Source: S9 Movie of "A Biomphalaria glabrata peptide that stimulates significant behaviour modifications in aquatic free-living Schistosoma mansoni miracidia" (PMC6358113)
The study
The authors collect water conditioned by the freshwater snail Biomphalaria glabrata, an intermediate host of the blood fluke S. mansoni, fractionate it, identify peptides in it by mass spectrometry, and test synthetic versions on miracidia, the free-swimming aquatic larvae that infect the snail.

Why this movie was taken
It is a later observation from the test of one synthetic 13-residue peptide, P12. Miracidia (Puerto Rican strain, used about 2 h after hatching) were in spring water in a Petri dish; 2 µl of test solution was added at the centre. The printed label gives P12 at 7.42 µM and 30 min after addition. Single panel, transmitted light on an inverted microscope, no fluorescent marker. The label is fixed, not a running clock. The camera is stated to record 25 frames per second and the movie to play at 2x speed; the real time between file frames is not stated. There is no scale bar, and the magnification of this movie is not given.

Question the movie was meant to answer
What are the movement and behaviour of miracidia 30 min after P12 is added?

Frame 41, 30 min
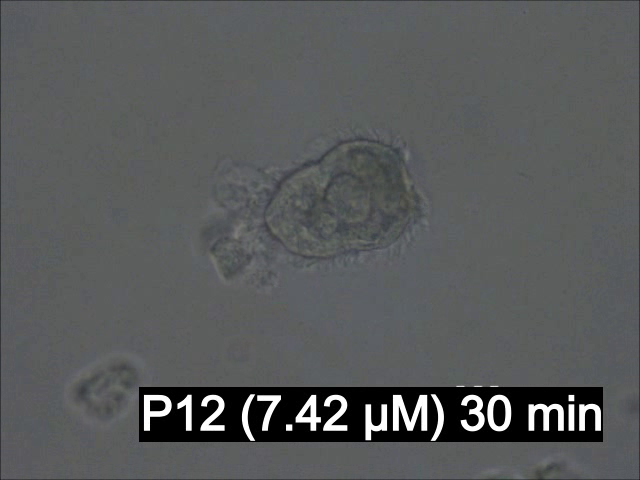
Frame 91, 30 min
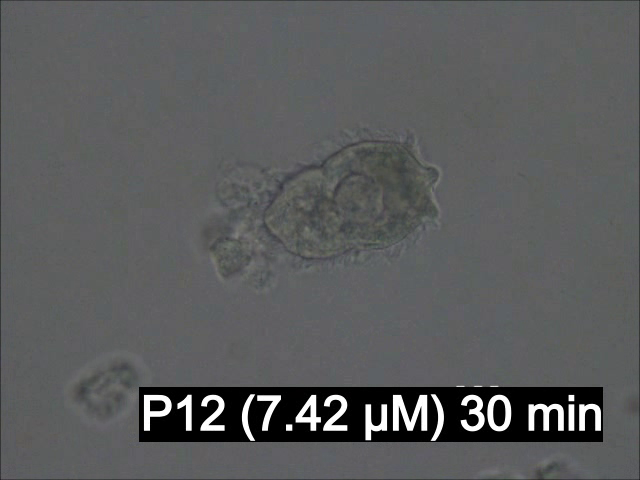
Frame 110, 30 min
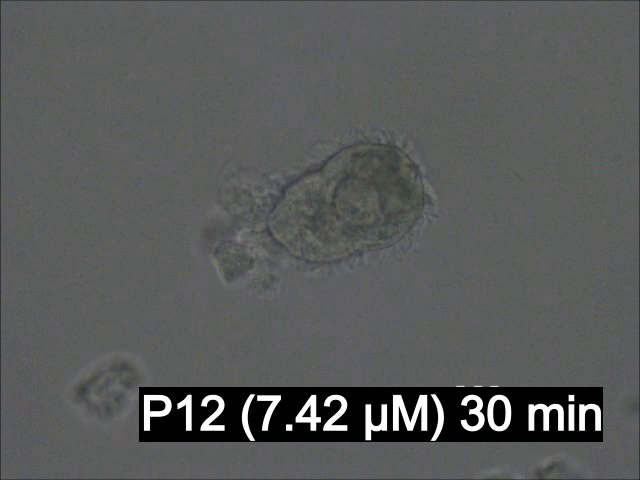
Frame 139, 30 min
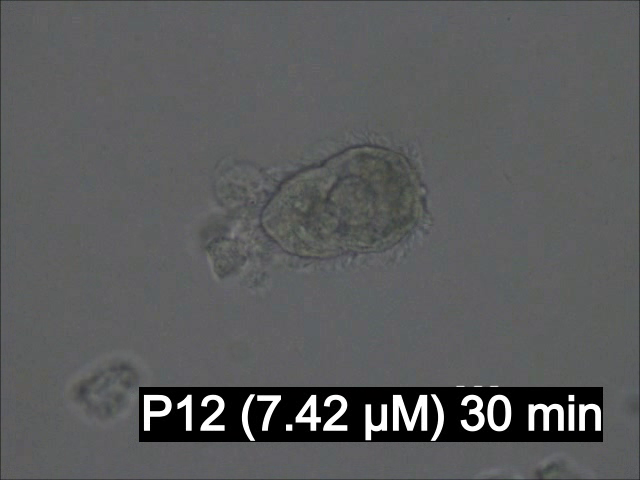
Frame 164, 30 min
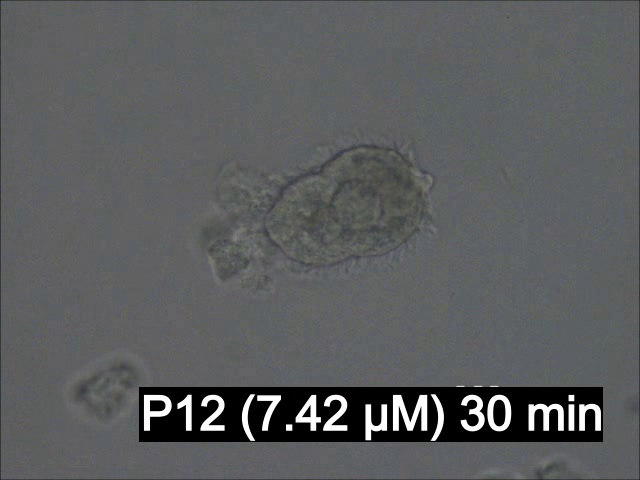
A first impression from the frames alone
The front end rocks with a nearly constant period of about 109-110 file frames. Frames: the smooth-dome view recurs around frames 13, 110-122, 220-232 and 331-341, each time followed by the pale-rimmed knob, bead and flat views. Repeats this even would be unexpected from random struggling or drift. Inference: a rhythmic driver is still running in a larva that is not swimming. Candidates are a neural or muscle pacemaker, or a mechanical oscillation of a loaded, ciliated body. The background mentions no rhythm. Only about four cycles are seen, and the frame interval is unknown, so no period in seconds can be given.

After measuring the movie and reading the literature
A stalled fluke larva repeats one pose
One blood-fluke larva that had stopped swimming half an hour after meeting a snail peptide returned four times, at fairly even intervals, to the same rounded pose and each time then pulled in its front end, but four repeats in one animal cannot show that an internal clock is running.

The larva in S9 has stopped swimming but keeps moving in place. The first reader saw its front end return to a smooth dome about every 110 frames. The recurrence is real: scoring each dome only with the other domes' images finds 4 of 4, at about frames 26, 116, 227 and 340, and tail displacement, tracked separately, peaks at 18, 117, 227 and 340. The spacing is 91-99, 110 and 113 frames: fairly even, less constant than stated.

The front does not move alone. The tail and the debris stuck to it move with it, while free debris varies by only a fifth of a pixel (half a pixel at most near frame 117) and stays equally sharp. Stage shake, refocusing and flow are therefore poor explanations, and I saw no looping. After 4 of 4 domes the apex pulls in deeply 32-39 frames later, then pushes out a knob. Two of six retractions, at 194 and 414, come without a dome, so retractions alone are uneven: 98, 45, 72, 106 and 42.

Is there a pacemaker? The tests that would decide it, long records at known frame rate, many larvae, plain-water controls and drugs, cannot be run here. Of five traces, tail_x and vacuole_x repeat more than red noise gives (p about 0.001, uncorrected, and both follow the same body); tail_y and PC1 are borderline and length fails (p 0.28). Three intervals this even arise by chance in 4-11% of draws if single intervals scatter by 20-33%, more often if the first is 91. The only comparable movie, S10 (hundredfold less peptide), shows tail-held larvae contracting strongly, but by my kymograph reading at gaps of about 18-48 frames and with a long pause. It is panned, so it argues only weakly against a clock. Nothing ties the timing to P12.

The paper already names the behaviour: at 30 min swimming gives way to extension and contraction or small rotations, as in transformation assays. Fig 5, Fig 2 and S3 Table report swimming only. Counting shortening-and-elongation cycles is a known motility score in schistosomulae, and serotonin stimulates sporocyst movement. I found no report of an even period in stalled miracidia; those searches are shallow.

Best reading: ordinary contraction and rotation of a larva held at its tail, fairly even in a short clip (about 65%). A true motor rhythm (20%), a cilia-driven tethered swing (13%) and an artefact (2%) remain.

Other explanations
1) A true motor rhythm (neural or muscle) of about 110 frames, about 20%. For: intervals 99/110/113, consistent delay to retraction, acf peaks at 1x and 2x. Against: three intervals in one animal; length not periodic at this lag (p 0.28); tail_y and PC1 borderline; retractions without domes at 194 and 414; S10 looks irregular. If single intervals scatter by 20-33%, three this even arise by chance in 4-11% of draws, and more often if the first interval is 91.
2) Ciliary thrust swinging a tethered body against debris, about 13%. For: much of the regular signal is whole-body displacement including tail debris. Against: outline and apex change shape, which rigid swing alone cannot do. Ciliary beat was not detectable above noise, so this is not excluded.
3) Stage vibration, focus change, flow or file looping, about 2%. Against: free debris is almost still and equally sharp; successive domes are not pixel-identical. Slightly for: the 0.5 px debris excursion near 117.

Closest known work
Nearest: PMC6358113 (passages read), same movie; names extension-contraction and small rotations at 30 min. What is left as new is only the timing: four recurrences 91-113 file frames apart, each followed by a retraction, in one larva.
PMC3894222 (passages read): schistosomulae move by repeated shortening and elongation, scored as frequency per minute; serotonin stimulates movement and lengthening of S. mansoni sporocysts (citing Boyle 2000, not opened). Same kind of movement and same species; different stages, no test of evenness in the passages read.
PMC13026224 (passages read): peptides on miracidia, swimming metrics to 360 min; no contraction timing found.
PMC11349301 (passages read): about 19% of miracidium cells are muscle; anatomy, no rhythm found.
PMC3040701 (not opened, search abstract only): control of miracidial ciliary beat; different motor.

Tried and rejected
Mask outline, area, angle and length: failed on codec noise. Front-to-tail edge length: works frame by frame but gives no stable 110-frame period. Field drift, focus, looping: rejected. Ciliary beat by high-pass spectrum: indistinguishable from background, so uninformative, not negative. Automatic scene-cut detection in S10 flagged none although panning is obvious by eye, so it was ignored. S10 intervals are eye readings of a saturated kymograph in a panned movie with larvae partly out of frame. The red-noise null is AR(1) on every sixth frame; a harder null with a preferred interval was not run.

